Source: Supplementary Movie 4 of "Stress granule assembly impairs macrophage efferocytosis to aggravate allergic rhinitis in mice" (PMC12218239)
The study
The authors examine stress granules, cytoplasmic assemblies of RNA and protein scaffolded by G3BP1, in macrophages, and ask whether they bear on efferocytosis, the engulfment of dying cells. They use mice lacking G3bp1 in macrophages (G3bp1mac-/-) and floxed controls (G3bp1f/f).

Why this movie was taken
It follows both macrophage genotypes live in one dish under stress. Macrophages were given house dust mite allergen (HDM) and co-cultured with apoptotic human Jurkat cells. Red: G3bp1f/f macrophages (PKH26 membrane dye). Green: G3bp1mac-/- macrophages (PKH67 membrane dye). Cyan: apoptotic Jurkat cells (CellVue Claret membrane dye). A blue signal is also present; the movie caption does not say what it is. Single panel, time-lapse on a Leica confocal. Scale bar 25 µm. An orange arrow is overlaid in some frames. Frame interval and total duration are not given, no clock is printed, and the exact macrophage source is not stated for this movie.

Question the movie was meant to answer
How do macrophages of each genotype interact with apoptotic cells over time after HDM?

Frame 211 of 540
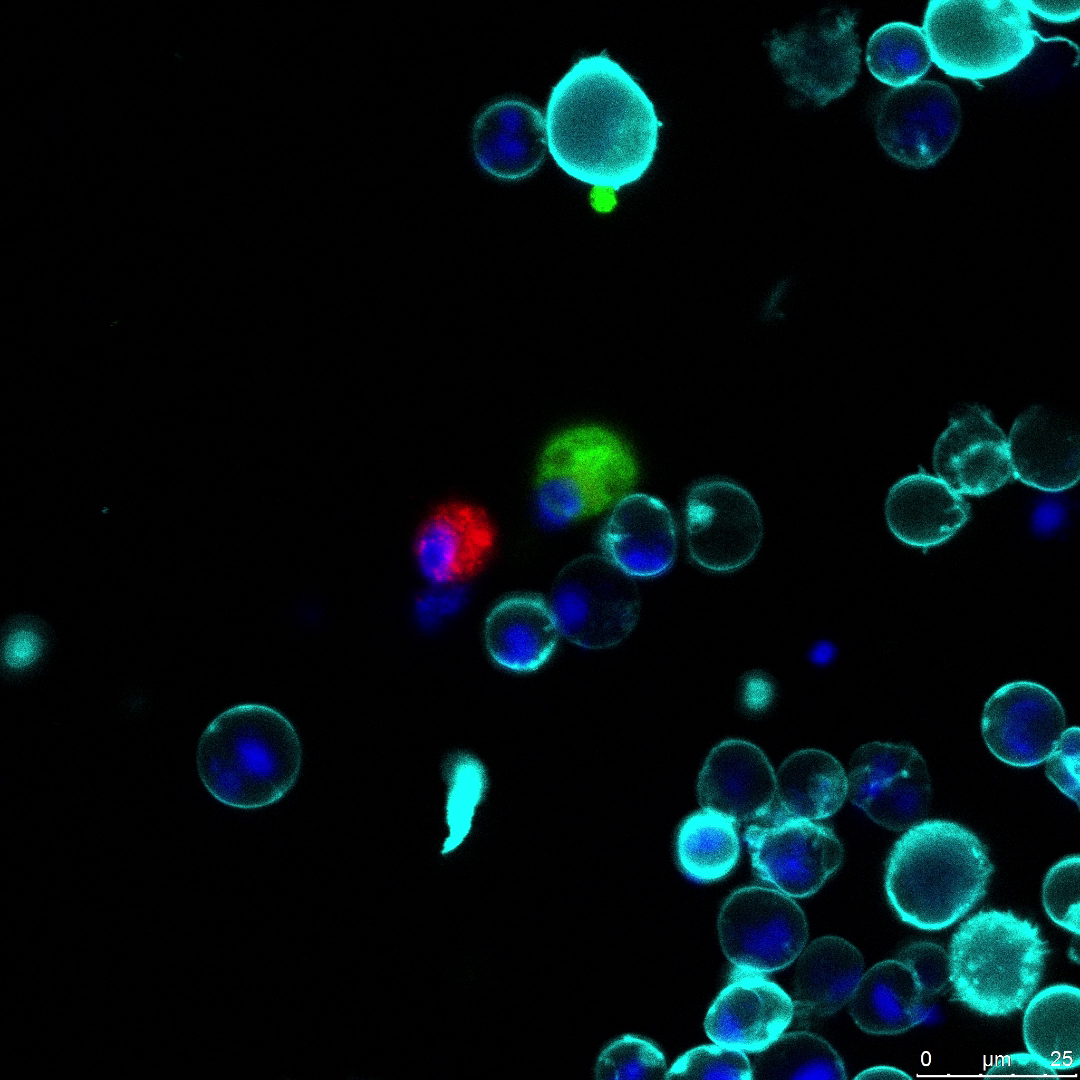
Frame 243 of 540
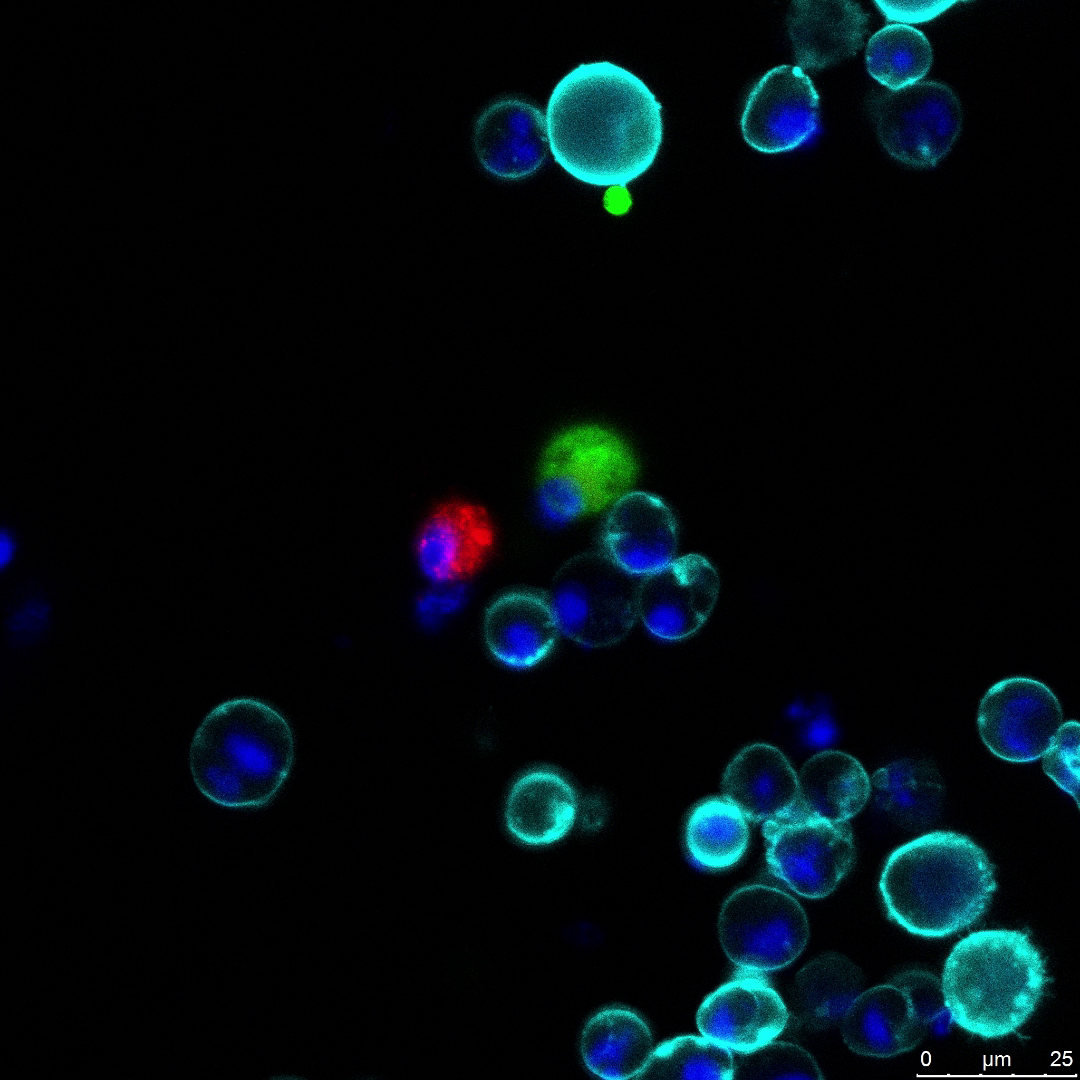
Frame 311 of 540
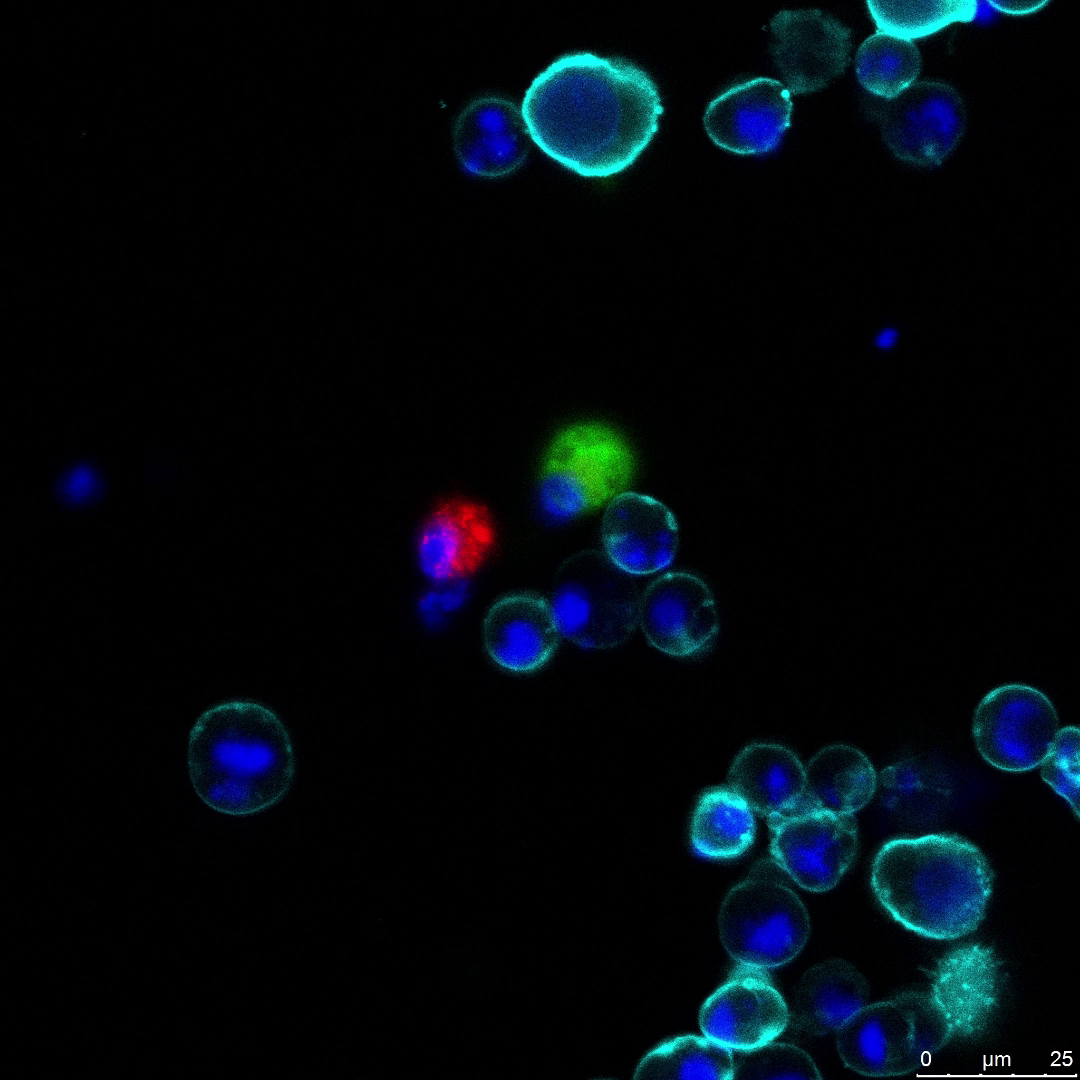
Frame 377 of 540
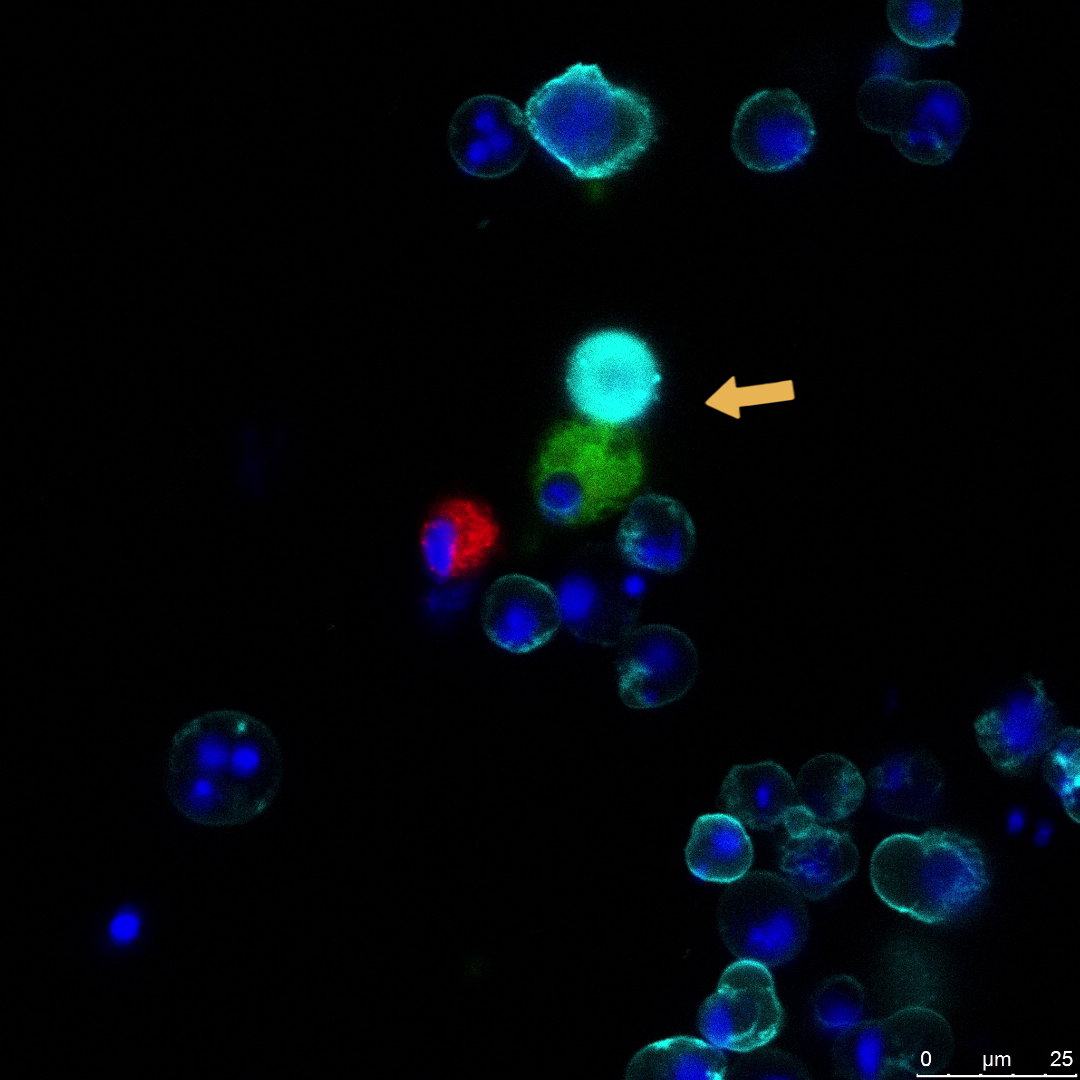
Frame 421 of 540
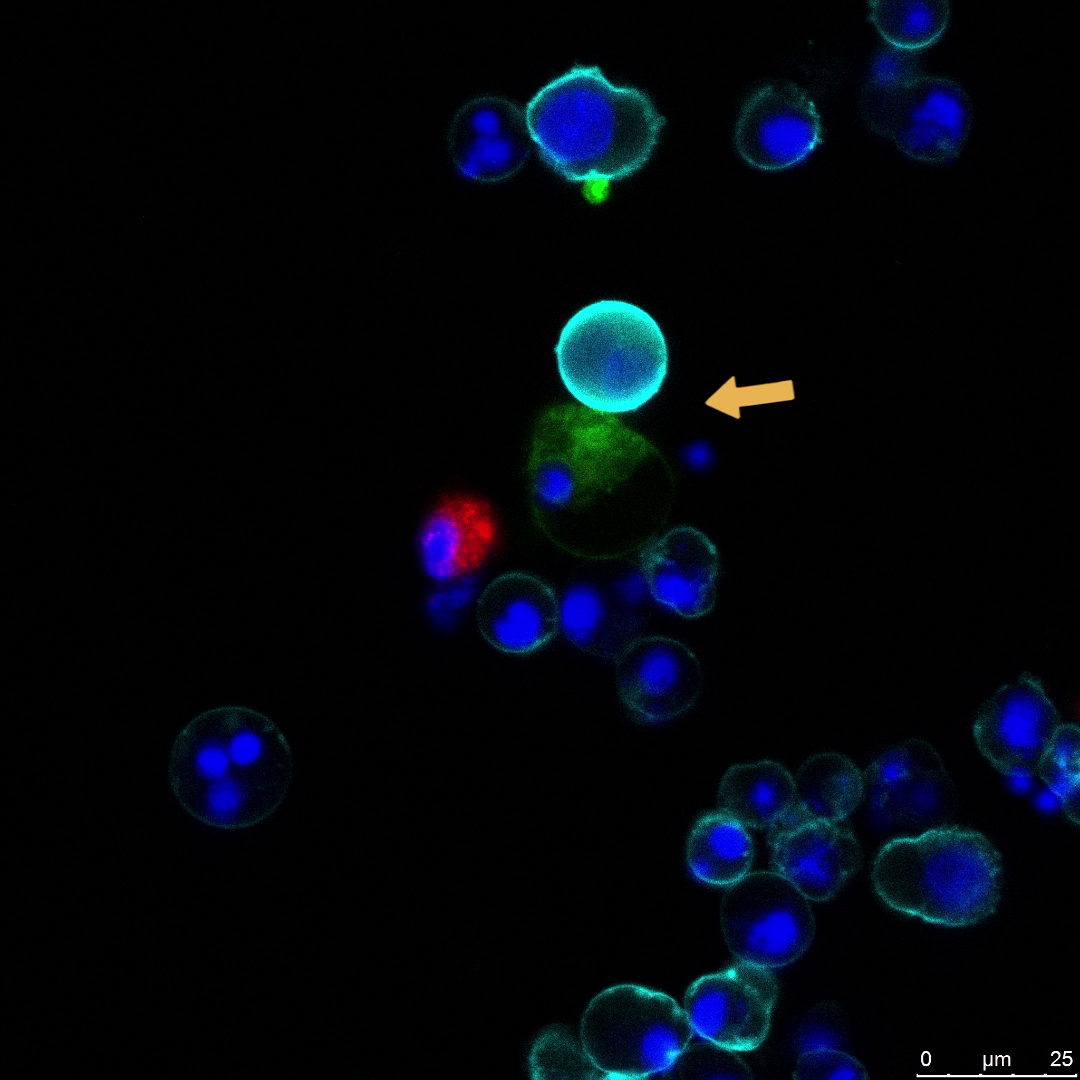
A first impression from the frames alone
Apoptotic prey also forms persistent one-sided dye-poor bulges, like the macrophages. Seen: the large cluster cell is round and evenly Claret-filled up to about frame 166. It becomes oval by 211 and asymmetric by 286. From 346 it has a smooth, empty lobe on one side and a rougher lobe holding the unidentified signal on the other. The large cell above the macrophages also becomes lobed, with the signal held to one side of a clear region in late frames. Earlier notes treated ballooning as a macrophage event. Known: secondary necrosis after apoptosis can produce swelling and membrane separation. Inference: three cell types or genotypes showing one-sided swelling in one field favours a shared cause such as light dose, osmolarity or membrane failure over G3BP1 loss or phagocytosis. A change of focal plane between frames 331 and 346 may exaggerate the cluster cell's change.

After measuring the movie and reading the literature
Some prey and both macrophages balloon on film
In this single film, both macrophages in view (one of each genotype) and a minority of the dying prey cells push out clear membrane lobes at different times, so a balloon by itself should not be read as a sign of eating or of losing G3BP1.

What cannot be tested comes first. This is one field with one macrophage per genotype, no unscanned area, no z-data and no membrane-failure dye, so the cause of any lobe is inference. The film holds about 36 real time points.

The cluster prey cell does what the first reader said. It is a sphere to frame 166, then draws out: aspect ratio 1.17 at 331 and 1.49 at the end, with the far lobe holding roughly half the Claret of the near side from 226. Two earlier readings, at 196 and 211, go the other way, when the axis was poorly defined. A real focus change occurs at 331->346 and reverses at 391->406, but the lobe precedes and outlasts it.

The upper cell is only partly as described. Its blue-free side is as bright or brighter in Claret, and the split appears mainly as stain fills an off-centre nucleus. Fig. 3i labels that stain DAPI.

Lobing is a minority behaviour in prey. By eye at frame 511, about 4 of 19 scorable cells are clearly lobed, 3 doubtful and 12 not. One swollen, strongly stained cell stays perfectly round. This count speaks against a uniform field-wide cause, and I lowered that probability to about 25%.

Both macrophages balloon. The green null cell does so in one step between 376 and 391. The red G3bp1f/f cell shows two faint outlines, at background through 451, a trace of one at 466, and clear from 481. They are red and carry essentially no green, so they are not leak from the neighbour. Thus 2 of 2 macrophages, 1 of 1 per genotype, balloon; loss of G3BP1 is not necessary, though an effect on timing cannot be judged from one cell each.

For prey, ordinary secondary necrosis after 254 nm UV suffices; the nearest opened paper is on UV-killed Jurkats (PMC6288192). For the macrophages, light, osmotic or HDM injury, or contact in the green cell, remain open. Onset after arrival ranges from about 7 to 31 time points, which fits no simple dose. Both macrophage nuclei were stained long before ballooning, so stain does not date the injury.

The paper displays the green balloon and lobed arrowed prey in Fig. 3i without comment; Supplementary Fig. 3 shows no cell shapes, and I found no mention in the text or review file. The two other movies opened cannot test it. The biology is ordinary. The value is a caution: a balloon here should not be read as engulfment.

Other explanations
Rivals answer different questions, so the figures do not sum to 100%.
1) Light dose as cause in the macrophages: ~30%; in prey lobes ~15%. For: repeated scanning, fading Claret. Against: unequal latencies, about 12 of 19 prey unlobed. Untested: no unscanned field, laser power not found in Methods.
2) Osmotic or HDM injury of macrophages: ~20%. Untested. Staggered onset argues against a sudden shift, not against slow evaporation.
3) Contact or engulfment triggering the green balloon: ~25% for that one cell. For: it appears at 391, one time point after prey contact at 376. Against: it lies at the pole away from contact, and the red cell balloons too; whether red was touched by prey was not measured.
4) G3BP1 loss as the necessary cause: ~3%. Against: the single G3bp1f/f cell balloons. One cell per genotype cannot exclude an effect on timing.
5) Focus or two overlapping cells: ~7% for the cluster cell (one outline lobes gradually before the focus step and keeps the lobe after); ~60% that an off-centre nucleus revealed by DAPI explains most of the upper cell.
6) Dye leak from green making the red outlines: ~3%. Against: green contrast near zero there. Red membrane shed next to the cell instead of attached balloons: ~15%; no z-data.
7) UVC 'bubbling death' in prey: ~8%. Retarded at 37 C and without caspase activation.

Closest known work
All opened by passages, not in full, except where marked.
NEAREST: PMC6288192: UV-killed Jurkats progress to secondary necrosis at 4-16 h. Same prey line and trigger type. Differs: bulk LDH and flow, no lobe shape, no co-culture.
PMC4480731: one large bubble per UVC-treated cell before nuclear dye uptake. Same: UVC, single bubble. Differs: nuclear gas bubble, cold-favoured, no caspase activation or phosphatidylserine flip, no macrophages.
PMC5752838: review of membrane changes in cell death, including secondary necrosis.
PMC10657445: cell swelling activates NINJ1; NINJ1 in secondary necrosis.
PMC8718804 (abstract only): blue-light phototoxicity.
LEFT AS NEW: only the case, i.e. that in this efferocytosis film the control-genotype macrophage, the null macrophage and a minority of prey all balloon. No paper stating that was found in nine keyword searches.

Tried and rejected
Threshold segmentation merged neighbours, replaced by radial contours. Mis-seeded census in a check and contours in a check, discarded; replaced by a check and an eye count on a check. 'Dye-poor lobe' for the upper cell: rejected. Focus as sole cause in the cluster cell: rejected. Green bleed-through as source of the red outlines: tested and rejected. The first decoys used only the upper mask; repeated for both. DAPI rise as a clock for membrane failure: unsafe. A measured, blinded lobe score for every prey cell was not made.

